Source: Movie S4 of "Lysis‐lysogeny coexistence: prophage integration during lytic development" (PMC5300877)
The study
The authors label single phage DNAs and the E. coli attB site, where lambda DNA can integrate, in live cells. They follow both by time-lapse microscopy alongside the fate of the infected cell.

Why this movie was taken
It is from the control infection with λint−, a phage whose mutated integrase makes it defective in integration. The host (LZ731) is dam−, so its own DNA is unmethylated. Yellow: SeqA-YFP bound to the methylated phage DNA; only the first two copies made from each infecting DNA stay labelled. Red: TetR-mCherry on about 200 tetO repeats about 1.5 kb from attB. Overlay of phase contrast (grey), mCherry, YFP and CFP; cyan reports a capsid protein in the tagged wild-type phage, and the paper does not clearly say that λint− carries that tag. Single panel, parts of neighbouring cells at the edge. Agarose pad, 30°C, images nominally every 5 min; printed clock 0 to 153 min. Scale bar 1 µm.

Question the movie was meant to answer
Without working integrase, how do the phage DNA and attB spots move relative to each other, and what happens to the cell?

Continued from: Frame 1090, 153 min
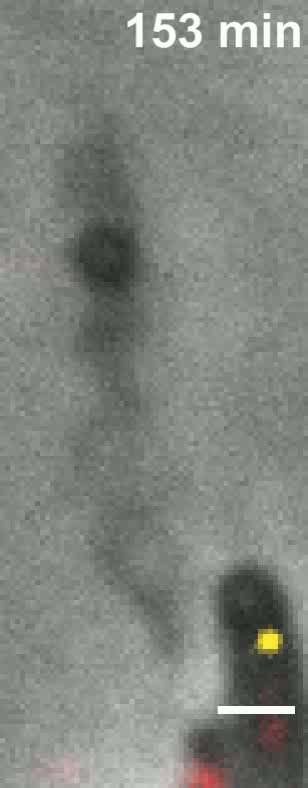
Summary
Lambda DNA entering E. coli can drive lytic replication or lysogeny. Integration requires phage integrase and host IHF to join attP to attB. Here integrase is defective; SeqA-YFP follows up to two labelled phage DNAs, and TetR-mCherry marks the locus beside attB.

At 0 min the host was about 5.5 µm long, with two attB foci and one phage focus. The phage DNA approached and left the nearer attB repeatedly (close at 5–10, 20–25 and 60–75 min; apart at 15, 30 and 80 min). Meanwhile the distal attB resolved into two sisters by 35 min, which spread to 2.3 µm at 45 min. The inner sister then retreated steadily from midcell to its pole, so the attB-free middle of the cell widened from about 2.5 µm at 45 min to nearly 7 µm at 131 min. From 85 to 131 min the phage DNA lingered about 0.3–0.5 µm from its attB near one pole while both kept rearranging.

The host grew past 9 µm and widened from about 0.9 to 1.1 µm without clear constriction, then appeared lysed at 133 min. A collapsed ghost and a rounded remnant persisted to 153 min.

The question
The movie answers partly. For this cell, it clearly shows that phage DNA and attB move as separate spots, by repeated approach and separation (gaps of 0.6 µm at 25 min, 1.7 at 30, about 0.4 at 60 and nearly 0.8 at 80). Both spots contribute to these changes. The final association at 85–131 min shows that proximity can last until lysis without working integrase. Its distances overlap those in the study's wild-type movie of integration in a lytic cell (about 0.2–0.5 µm), so lasting closeness in a lytic cell can be mistaken for integration. Lysis ended observation before any further separation, so weak attachment cannot be excluded. The fate is clear: lysis between 131 and 133 min. One cell cannot show that the integrase defect caused lysis, and 5-min sampling misses brief contacts. Later phage copies were unlabelled. No capsid signal appeared, unlike in two wild-type lytic movies, so this phage probably carries no tag.

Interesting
1. The distal attB split by 35 min, but the original attB showed only TetR-mCherry haze (about 85–115 min), never resolved sisters. Replication may be asynchronous: SeqA is required for synchronous initiation [PMC5145175], and dam− cells lack the methylation it recognises. Sisters may instead stay cohesive or out of focus. The asymmetry is fairly clear, its cause uncertain. Test: image oriC and attB together in uninfected dam− and dam+ cells.

2. The host lengthened by over 60% without clear constriction. Phage Kil may have blocked FtsZ assembly, as it does in induced lysogens [PMC3961180], but slow division or dam− mismatch-repair damage and SOS induction could also explain it. Elongation is certain, the cause a guess. Test: compare kil− phage, uninfected hosts, FtsZ rings and an SOS reporter.

3. The attB loci moved to both cell ends, by more than growth explains, and the phage DNA ended at the edge of the empty middle, next to one of them. In other lytic infections, expanding phage DNA pushed attB toward the poles [PMC7393140]. Unlabelled phage copies filling the middle could therefore have trapped the two spots together near the pole; transient DNA contact is the alternative. The displacement is clear, its cause a guess. Test: label all phage DNA and the nucleoid, use replication-defective phage, and track a control chromosomal locus.

